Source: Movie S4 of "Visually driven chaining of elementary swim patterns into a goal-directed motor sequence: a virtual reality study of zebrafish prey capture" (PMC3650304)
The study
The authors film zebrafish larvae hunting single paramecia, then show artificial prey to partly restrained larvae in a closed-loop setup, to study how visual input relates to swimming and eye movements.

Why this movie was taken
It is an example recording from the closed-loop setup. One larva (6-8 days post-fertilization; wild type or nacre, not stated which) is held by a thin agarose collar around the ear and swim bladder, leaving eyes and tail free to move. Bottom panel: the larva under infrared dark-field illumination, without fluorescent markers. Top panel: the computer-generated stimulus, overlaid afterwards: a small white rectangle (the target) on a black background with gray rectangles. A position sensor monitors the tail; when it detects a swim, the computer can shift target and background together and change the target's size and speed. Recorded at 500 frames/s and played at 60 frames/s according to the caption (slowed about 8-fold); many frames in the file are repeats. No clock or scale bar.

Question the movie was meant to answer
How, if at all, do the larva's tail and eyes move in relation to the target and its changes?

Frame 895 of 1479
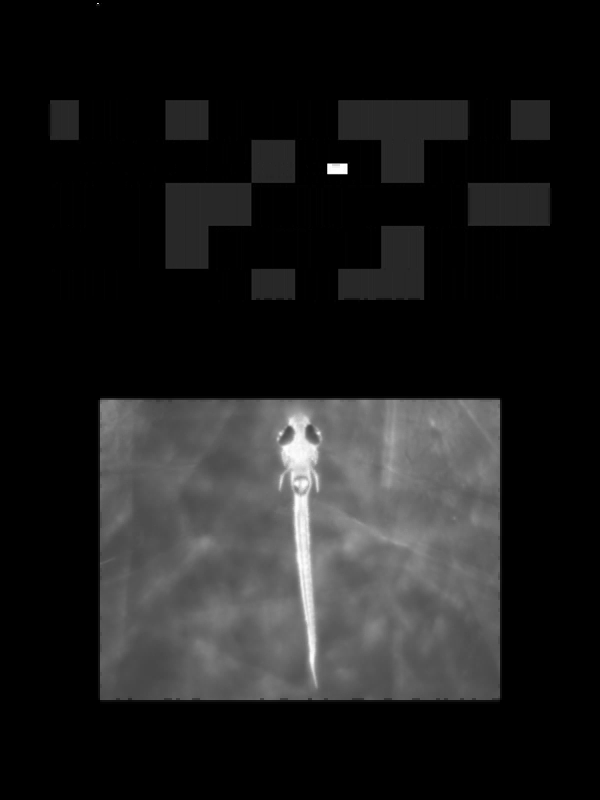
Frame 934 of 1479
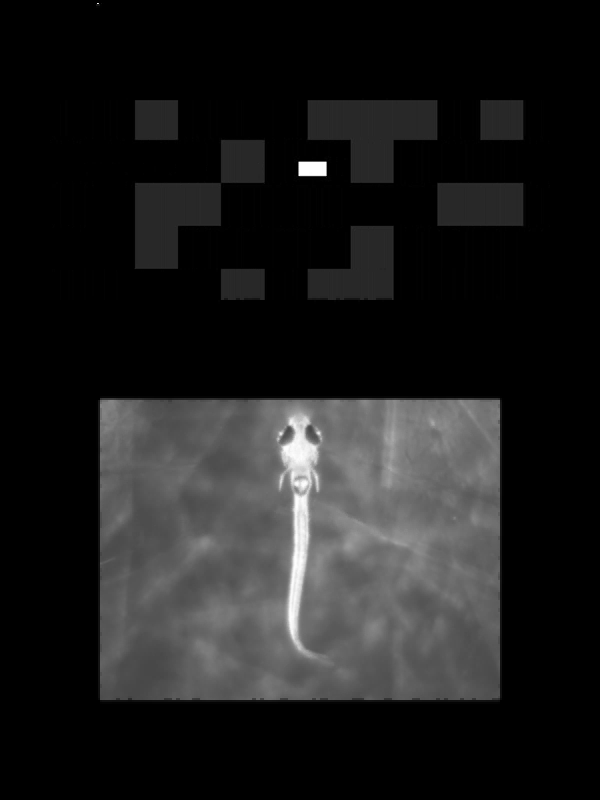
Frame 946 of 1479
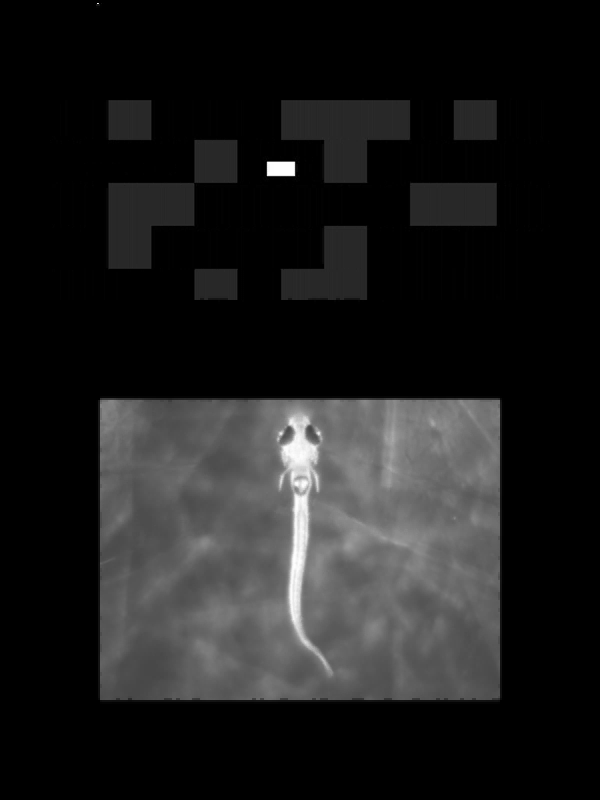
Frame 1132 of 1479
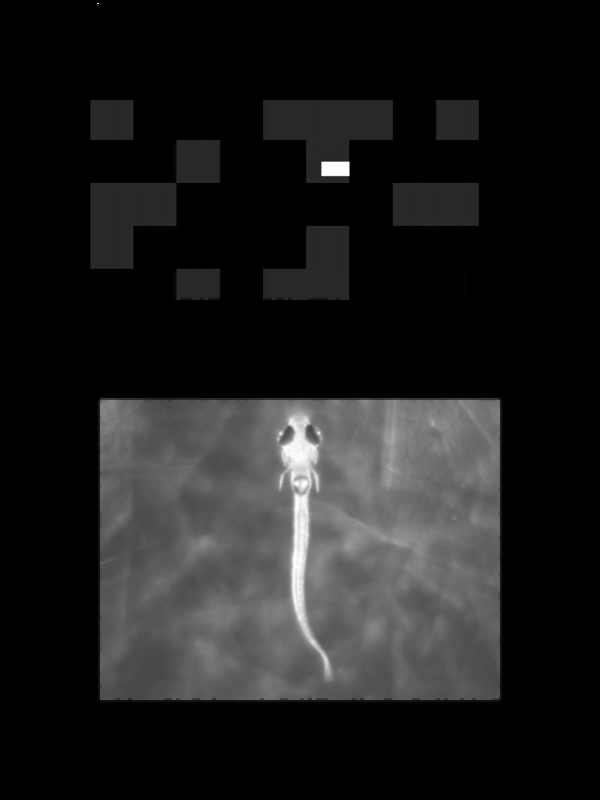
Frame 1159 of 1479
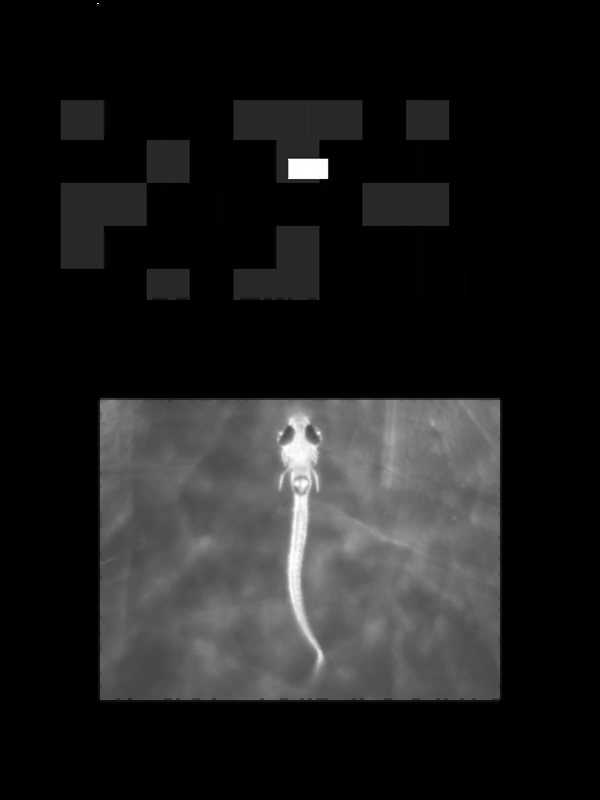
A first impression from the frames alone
Within the converged state, three turns start when the target's leading edge reaches nearly the same place, although its width and speed differ. Frames: I estimated target edges from the close-ups and interpolated to the bout onsets in the notes (895, 1126, 1279). At onset the target's right edge lies about 64-66 close-up pixels right of the body axis in all three bouts. Its centre lies at about +52, +45 and +37, and its trailing edge at about +38, +25 and +9. Target width roughly doubles over these bouts and drift speed also nearly doubles. The delays after the centre crosses the midline (about 190, 130, 70 ms) therefore need not mean faster reactions; they are roughly what a fixed leading-edge position would give. Inference: tectal circuits might trigger the next turn from the onset edge of the target entering a fixed retinotopic zone, rather than from its centre or the elapsed time. Caveats: only three events; onsets and edges carry several pixels of error; a fixed visuomotor delay would move the effective trigger positions apart. Bout 2, which began before full convergence, started with the edge at about +119, so any such rule would have to apply only inside the hunting state. The last pause also passes this edge position (about frame 1411) without a turn by 1477, so it is not a sufficient trigger.

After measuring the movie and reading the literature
Three swims begin at one target-edge position
In one tethered fish larva, three of four swims toward the right-moving target began when the target's front edge was at nearly the same place, but a realistic reaction delay spreads the match out, one later pass gave no swim, and the cause is untested.

What this film cannot test comes first. Separating a leading-edge trigger from other rules needs target width and speed varied independently over many trials. Here they rise together, in one fish and one trial, and Movie S3 is the identical recording. The cause stays untested.

A larva hunting in virtual reality swims in short bouts. After each, the computer returns the target to about 10 degrees left of centre, larger and faster. The first reader noticed three late bouts starting with the target's front edge in nearly the same place.

That is there. Bouts 3, 4 and 5 begin with the leading edge 46.4, 44.6 and 43.8 pixels right of the body axis, a range of 2.6 pixels; the centre ranges over 12 and the trailing edge over 22. Allowing for frame sampling and projector refresh, the edge range could be 1.5-6.9 pixels, but it stays smaller than the centre's. It holds for 3 of 4 bouts to the right-moving target and 3 of 4 converged passes. Bout 2 began with the edge at 85 pixels, and the last pass crossed the place and ran 133 ms further without a swim before the film ends. The bouts are fairly symmetric swims rather than strong turns.

The inference to a fixed zone in the visual map does not follow. The brain acts some time before the tail moves. With a 40 ms delay the edge range becomes 8.5 pixels; with 100 ms, 17. For each delay another point ahead of the target fits well. The eyes also shift by perhaps 2 degrees, about 8 pixels (rough), so agreement on the display is not agreement on the retina.

The paper's data mostly point away from a position rule. Reaction time varies several-fold with update timing when start position, size and speed are fixed (Figure 7F), and restarting the target farther to the side delays the second swim (Figure 6D). Both concern second swims. Overshoot and undershoot groups have similar late pauses (Figure 5F), decisive only if all updates were at +10 degrees, which is not stated.

Some evidence goes the other way. So close a match is rare in simulation (0.5-2% allowing three target points), though chosen after looking. The edge stays steadier than the centre at every delay tried, and published mean pauses, converted with this movie's geometry, also vary less for the edge.

I judge the match most likely a by-product of the stimulus schedule and the known shortening of pauses as targets grow and speed up. Figure 5D appears to show this trial without edges. I found no paper testing an edge rule. It merits a cheap reanalysis of existing trials, no more.

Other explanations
1. Fixed leading-edge trigger inside the hunting state (about 8%).
- For: 3 of 4 converged passes; (a)-(c) above.
- Against: needs near-zero delay; last pass; Figs 6D and 7F. In Fig 5F the overshoot (+10 deg) group's later pauses (about 404, 194, 161 ms) are close to the undershoot group's. If every update was at +10 deg, edges would start at 48-58 px, already at or past the zone, and reach 118-132 px; the text does not say whether later updates were at +10 deg.
- Retinal position: the eyes are nearly but not exactly steady. Approximate orientations in pauses 3, 4, 5 are left -33, -31, -31 deg and right 24, 25, 25 deg (partly cropped eyes, so rough). A shift of about 2 deg equals about 8 px, so the 2.6 px match on the display does not establish a match on the retina.

2. A point ahead of the target, or a displacement threshold, plus a delay (about 10%). For each delay tried, some point ahead of the target gives a range of about 1.2 px or less. That shows only that three points do not constrain the model.

3. Accumulated target area in the right hemifield (about 2%). 24k, 22k, 29k, 33k px2.frame at bouts 2-5, within 1.5-fold, but 126k on the last pass without a swim. Post hoc.

4. Other or measurement artefact (about 5%). Edges and onsets are clear and drift residuals are 0.07-0.19 px, but overlay and projector lag are unknown; one refresh is 2.8, 3.7, 5.3 px of travel.

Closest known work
Nearest: PMC3650304 (opened), the source paper. Same trial; it already shows pauses shortening with target size and speed, and their dependence on update position. It uses target angle, not edges. Left as new: only that the leading edge was steadier than the centre at onset in 3 bouts.

Others, opened by keyword only:
- PMC5034285: closed-loop virtual prey in tethered larvae; inter-bout interval 1.2-1.3 s and too variable to show a feedback effect. No edge analysis in passages read.
- PMC6930116: prey azimuth, altitude, distance and velocity before a bout control the movement. Concerns which movement is made; no target-edge test seen.
- PMC7550190: anterior tectal cells prefer larger objects and are needed for hunting. Possible substrate only.
- PMC4386024, PMC6557330: hunting-initiation assemblies; sustaining pursuit. No leading-edge timing rule in passages read.

Search result only: PMC6964921, predicted position error triggers human catch-up saccades. Related idea, different system.

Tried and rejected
- Movie 3 as a replicate: same recording.
- Constant time since centre, leading or trailing edge crosses the midline: not constant.
- Constant pause after the last swim: 348, 228, 126 ms.
- Edge rule with a shared delay: worsens steadily, though the centre worsens too and stays worse.
- Area-time integral: within 1.5-fold for bouts 2-5, fails on the last pass.
- Onset and refresh errors as the cause of the edge-centre difference: rejected, edge range smaller in all draws.
- Eye segmentation: failed; a second attempt gave rough angles only, and its darkness-moment version did not isolate the eyes.
- Literature searches for leading-edge triggers in fish and toads: no direct match.

